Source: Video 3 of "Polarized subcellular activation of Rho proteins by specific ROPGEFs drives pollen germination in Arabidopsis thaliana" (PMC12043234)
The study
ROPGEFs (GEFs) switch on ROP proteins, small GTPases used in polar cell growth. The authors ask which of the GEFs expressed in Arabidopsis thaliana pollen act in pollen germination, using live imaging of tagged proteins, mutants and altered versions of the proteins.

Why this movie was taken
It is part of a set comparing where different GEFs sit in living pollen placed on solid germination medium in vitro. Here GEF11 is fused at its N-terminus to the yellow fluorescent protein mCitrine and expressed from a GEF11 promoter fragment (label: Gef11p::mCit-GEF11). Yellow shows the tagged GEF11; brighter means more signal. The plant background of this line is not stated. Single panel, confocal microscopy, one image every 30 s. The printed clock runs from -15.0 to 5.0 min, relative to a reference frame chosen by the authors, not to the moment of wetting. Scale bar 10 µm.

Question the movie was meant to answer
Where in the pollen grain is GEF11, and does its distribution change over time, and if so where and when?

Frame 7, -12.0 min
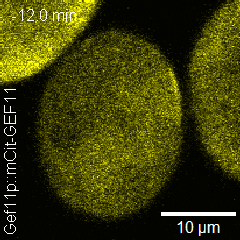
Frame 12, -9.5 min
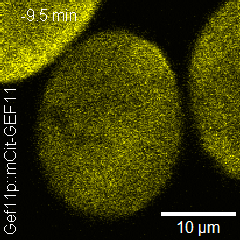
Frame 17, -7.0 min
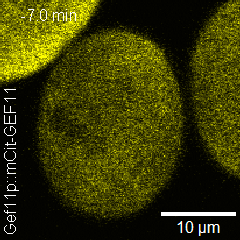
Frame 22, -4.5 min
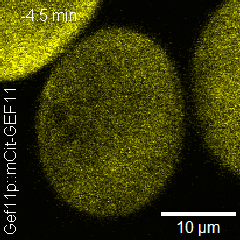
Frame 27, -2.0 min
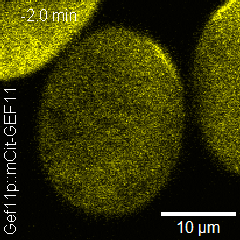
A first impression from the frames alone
GEF11 visits the future exit site, leaves for about 5 min, then returns to the same place before breakout. Seen: a cortical mCit-GEF11 line moves from the flank to the upper shoulder, is crispest at -9.0 min, and has dispersed by about -7.5 min. From then to -4.0 min the shoulder carries no sharp line. By -3.0 min a bright arc is back at nearly the same place, and the bulge emerges there by 0.5 min. Established: polarity domains in other cells (e.g. yeast) can wander and re-form before settling. Inference: the first visit may leave a cue that outlasts visible GEF11, such as a receptor, lipid, primed ROP or softened wall, which captures the second pulse. Alternatively a fixed landmark attracts both visits, or a persistent domain leaves and re-enters the optical plane. The background describes no search, release and recapture sequence.

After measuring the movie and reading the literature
Pollen growth protein marks exit site twice
In one filmed pollen grain a growth-switch protein gathers at the edge, fades for a few minutes and reappears at nearly the same spot just before the tube emerges there; the source paper already describes and plots this two-step behaviour, from this same grain.

What this movie cannot show comes first: it has one GEF11 grain followed to breakout, one optical plane and no second marker. Why the protein returns is untested.

A pollen grain must choose one place to push out its tube. Here tagged GEF11, a switch-on factor for the growth regulator ROP, marks that place twice, as the first reader saw. The bright rim patch moves from the right flank (348 deg) at -15 min to the upper shoulder (56 deg) at -9 min, about 12 µm along the edge. It fades, then returns at -3.0 min at 52-58 deg, where the bulge emerges. Two independent measurements agree: shoulder signal before, first visit, gap and second visit is 1.42, 2.84, 1.78 and 3.29, or 1.07, 2.09, 1.39 and 2.58.

Two details need correcting. The gap is not a clean absence: the sharp line goes, but the shoulder fades slowly, and by one measure never falls to its earlier level. The return takes one 30 s frame and coincides with a 0.3-0.4 µm wobble. Edge sharpness and grain area are unchanged, so gross defocus is unlikely, but a small plane shift is possible. A third outline fit showed a weak second visit, but it was visibly tilted off the grain.

GEF8 and GEF9 show two phases in 2 of 2 movies; the GEF12 control shows none by eye. Both return nearby rather than exactly, about 2-4 µm away. I first stated a larger shift, from a poor mask. Precise return is therefore 1 of 1 for GEF11 and 0 of 2 for its relatives.

The best explanation is a mobile, unstable polarity domain that drifts, partly dissolves and re-forms in the same region as growth begins. A cue left by the first visit is weakened by the shifted returns, by the residual signal and by normal germination of gef11 mutants. An active-ROP marker in a different grain shows no obvious long gap, which would fit such a cue, but it was not imaged with GEF11. An earlier landmark fits equally well.

The source paper already reports the sequence: signal lost after several minutes, regained at the germination site, with drift followed to its destination. Fig 1B plots this very grain with both peaks arrowed. Its 17 GEF11 traces are very variable. The authors accept an exploration and establishment reading. Related earlier work includes SEC3A, which oscillates at the site, and wandering Cdc42 sites in mating yeast. Only the memory idea is left, and this movie cannot test it.

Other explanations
1. A lasting cue left by visit 1 recaptures GEF11 (about 8%). FOR: both peaks and exit within about 1 µm in 1 grain. AGAINST: 0 of 2 other two-phase movies return as precisely; about half of grains are shifted; gef11 mutants germinate normally, so GEF11 is not needed to write an essential cue; residual shoulder signal makes a hidden memory unnecessary. Needed test: many grains in 3D, with bleaching of the site in the gap. Cannot be run here.
2. A fixed earlier landmark (receptor, lipid, wall, contact) draws both visits (about 25%; can coexist with the best explanation). FOR: sites always stay near the exit; authors name receptor kinases and lipids as candidates. AGAINST: visit 1 starts about 12 µm away and drifts in; no landmark imaged.
3. A continuous domain partly leaves and re-enters the plane (about 20% as a contributor, about 8% as the whole story). FOR: one-frame return with a 0.3-0.4 µm wobble; residual signal in the gap. AGAINST: edge width and area unchanged; two phases also in the GEF8 and GEF9 movies. Needed test: z-stack.
4. Bleaching, neighbour light or display scaling (under 3%): whole-grain signal changes smoothly.

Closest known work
PMC12043234 (opened; nearest): the same grain and sequence plus population data. What is left as new is only the untested lasting-cue idea and small details (gradual fade, one-frame return).
PMC5225640 (opened, passages): exocyst SEC3A-GFP moves to the future germination site before any shape change and its signal 'oscillated at this position'; it says ICR1/RIP1 behaves similarly. Different: other protein, no drift or several-minute gap described.
PMC4404733 (opened, passages): ARO1-GFP vesicles transiently accumulate below the future site about 3-20 min before germination. Different: vesicles, no cortical drift described.
PMC10569529 (opened, passages): mating-yeast Cdc42 sites appear, disappear and relocate before stabilising. Same logic, different organism and cue.
PMC7328677 (abstract only): biphasic Cdc42 polarisation in budding yeast.

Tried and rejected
- My first report put the GEF8 and GEF9 return at 30-40 deg from the first site, from a fixed mask that was off-centre in the main movie. Corrected: GEF8 is last clear at about 4-12 deg (-8 to -6 min) and returns at 20-32 deg (-2.5 to -2.0); GEF9 is at 48 deg first, then 60-70 deg at 0 to 0.5 min. Shifts are about 10-25 deg, roughly 2-4 µm. This is closer to 'same region' than I had said.
- GEF8 signal at 340-346 deg during its gap was dropped as a position: it is a constant stripe in a fit whose overlay is misplaced.
- GEF12 with the edge-free method crashed; in a check its outline fails once the tube emerges. The GEF12 negative rests on the frames and the authors' Fig 1.
- The ellipse fit of a check for the main movie was rejected (tilted overlay in the gap).
- 'Absent for about 5 min' narrowed to loss of the sharp line.
- Gross defocus in the gap: not supported.
- Searches for an earlier pollen report of release and recapture gave the source paper and SEC3A/ARO1 work.

